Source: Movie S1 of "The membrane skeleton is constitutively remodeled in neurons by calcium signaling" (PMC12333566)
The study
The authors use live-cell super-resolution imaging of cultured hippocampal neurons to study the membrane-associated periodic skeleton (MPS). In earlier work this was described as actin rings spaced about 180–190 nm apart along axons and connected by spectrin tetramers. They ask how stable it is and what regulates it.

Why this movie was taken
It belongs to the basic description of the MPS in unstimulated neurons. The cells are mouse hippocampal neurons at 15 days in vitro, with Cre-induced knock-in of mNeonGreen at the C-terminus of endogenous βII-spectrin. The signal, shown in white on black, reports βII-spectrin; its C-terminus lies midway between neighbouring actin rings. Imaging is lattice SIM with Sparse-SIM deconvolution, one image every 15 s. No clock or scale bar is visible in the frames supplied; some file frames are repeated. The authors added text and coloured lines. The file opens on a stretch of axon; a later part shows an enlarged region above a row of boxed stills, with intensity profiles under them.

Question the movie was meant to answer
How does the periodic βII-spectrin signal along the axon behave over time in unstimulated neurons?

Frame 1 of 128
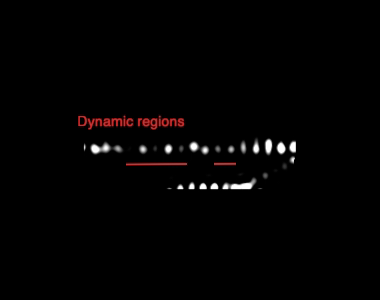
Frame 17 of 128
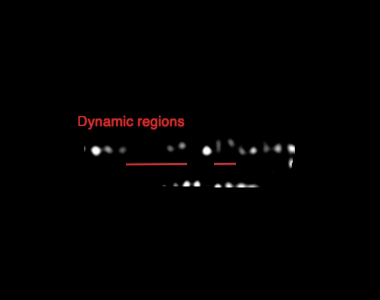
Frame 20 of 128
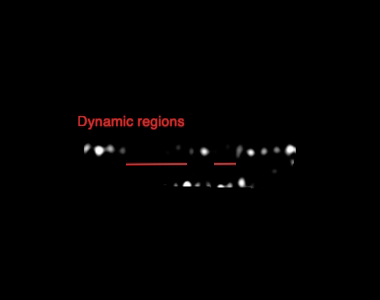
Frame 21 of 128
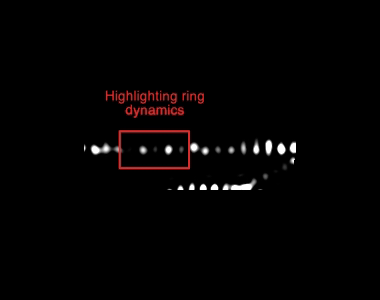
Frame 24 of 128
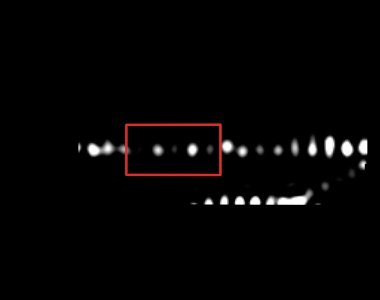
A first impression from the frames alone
Individual spectrin repeats vanish and return within one to three minutes in a resting axon, beside repeats that persist. Seen: the longer stretch empties in its middle by about 105 s (frames 8, 44) and briefly shows five sites at 135 s (frames 10, 52). The shorter stretch loses its second site by about 60 s (frames 5, 95), stands as four repeats at 195 s (frames 14, 110), then has two adjacent sites almost blank at 270 s. The bright first site of the shorter box stays throughout. Established: the MPS has often been treated as long-lived. Inference: tetramers detach and rebind locally. The 195 s recovery is the strongest case because the rest of the axon changes little; the 135 s recovery coincides with a general brightening. This is the movie's intended result.

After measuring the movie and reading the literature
Axon skeleton repeats blink off and on
In one resting axon, all nine tracked repeats of the spectrin skeleton in and beside the marked stretches fade and return within minutes while five reference repeats do not meet that test; this is the paper's own headline result, and one of its two showcased recoveries falls on a frame where everything looked brighter.

Three tests that would settle the cause cannot be run on this file: fixed axons as a time series, raw data before deconvolution, and a membrane marker in this axon.

The membrane skeleton of axons was long described as stable. In this one axon, single spectrin repeats fade to near background and return within minutes. By the paper's own criterion 9 of 9 tracked sites in and beside the marked stretches do so, and 0 of 5 reference sites; after normalising for brightness and leaving out frame 10, 8 of 9 remain, two of them dim from the start. The reader's times hold: the long stretch is nearly empty at 105 s and has five sites at 135 s; the short one loses its second site by 60 s, has four repeats at 195 s and two near-blank sites at 270 s. Not every reference repeat is steady: one varies ninefold.

The two recoveries are not equally good evidence. At 135 s the field is brighter: 1.5-fold elsewhere in the axon and 1.56-fold in a second neurite, for one frame. The stills labelled 'MPS formed' and 'Reformed' in the long stretch are the two globally brightest frames, and most sites there have no frame-to-frame memory. At 195 s the rest is slightly dimmer while the short stretch is fivefold brighter, and two of its three sites keep their state more than chance allows (p = 0.006 and 0.002). A crude simulation of constant sites did not reach the observed swings but was not calibrated.

The finding is the paper's headline. Figs. 1-4 and S1-S6 support it in other axons with a constant membrane marker, two other labels, diffraction-limited imaging and drug effects. Fig. 2C shows this very axon as a DMSO control; its panels labelled 60 and 90 s match movie frames 8 and 10, which at the stated interval are 105 and 135 s. One time scale is off by 45 s, which matters for rates only.

Local detaching and rebinding of tetramers is inference. The movie cannot separate detachment, cleavage and thinning; the paper argues for adducin phosphorylation and calpain cleavage. Earlier work from the group found a mostly static pattern, no phase shift and undetectable photobleaching recovery. Here 15 of 15 returning peaks fall in the original register, which could help reconcile the two, but remaining neighbours and fixed tetramer length would also produce it. Verdict: confirmed, already in the source paper, with a caution about the 135 s example.

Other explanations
1. FRAME-WIDE FOCUS, EXPOSURE OR RECONSTRUCTION GAIN, sharpened by sparse deconvolution. For: frame 10 rises in both axon and second neurite; frames 1 and 10 are brightest and are the stills labelled formed and reformed; L2 loses its return without frame 10. Against: 1.5x does not linearly give 89 to 1,263 at one site; 8 of 9 sites still qualify; frame 14 goes the other way. Large contributor at 135 s about 0.5, at 195 s about 0.1.
2. PHOTON NOISE PLUS DECONVOLUTION on constant sites. For: dim sites vary most; five of six long-stretch sites and S3 lack frame-to-frame memory. Against: an uncalibrated 1D simulation gave dim-site CV at most 0.68 and below-20% excursions in at most 10% of frames, against observed CV of 0.6-2.5 in the marked stretches; memory in two short-stretch sites; drug sensitivity. Sole cause about 0.15.
3. LOCAL MOVEMENT OUT OF THE OPTICAL SECTION. For: 2D SIM, spots shift slightly. Against: bright flanking sites a few repeats away; CellBrite in other axons. About 0.1.
4. BLINKING OR BLEACHING OF THE LABEL. Against: many copies expected per site (inference), recovery, other markers. Below 0.05.

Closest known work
NEAREST: PMC12333566 (source, opened): same observation, same axon in Fig. 2C, with quantification and mechanism. Nothing is left as new in the blinking itself; left over are the register count, the frame-10 caution and the 45 s label mismatch.
PMC4337613 (opened by passages): live STORM of betaII-spectrin-mMaple3 at DIV10, pattern mostly static over minutes with no phase shift, and essentially undetectable FRAP recovery with lattice-incorporated spectrin. Differs in age, transfected label and conclusion. Kept register agrees with its 'no phase shift'.
PMC13553066 (opened by passages): betaII-spectrin gaps and patches in human motor axons, not linked to proteolysis; cites the source; a different scale.
PMC6494423 (abstract only): disassembly after trophic deprivation.
PMC10227022 (abstract only): post hoc background suppression in SIM is nonlinear.

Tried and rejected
Drift as the cause: reference sites move up to about 5 px, under half a repeat. Identical frames in 1-20: none. Enlarged replays as independent data: rejected, they replay frames 1-20 (best r 0.77-0.99; frames 44 and 51 were ambiguous by correlation, 44 assigned to frame 8 by eye). Pure noise: not enough in a crude, uncalibrated simulation. 'Only the marked stretches change': rejected. Frame 10 as the whole effect: rejected, 8 of 9 sites remain.

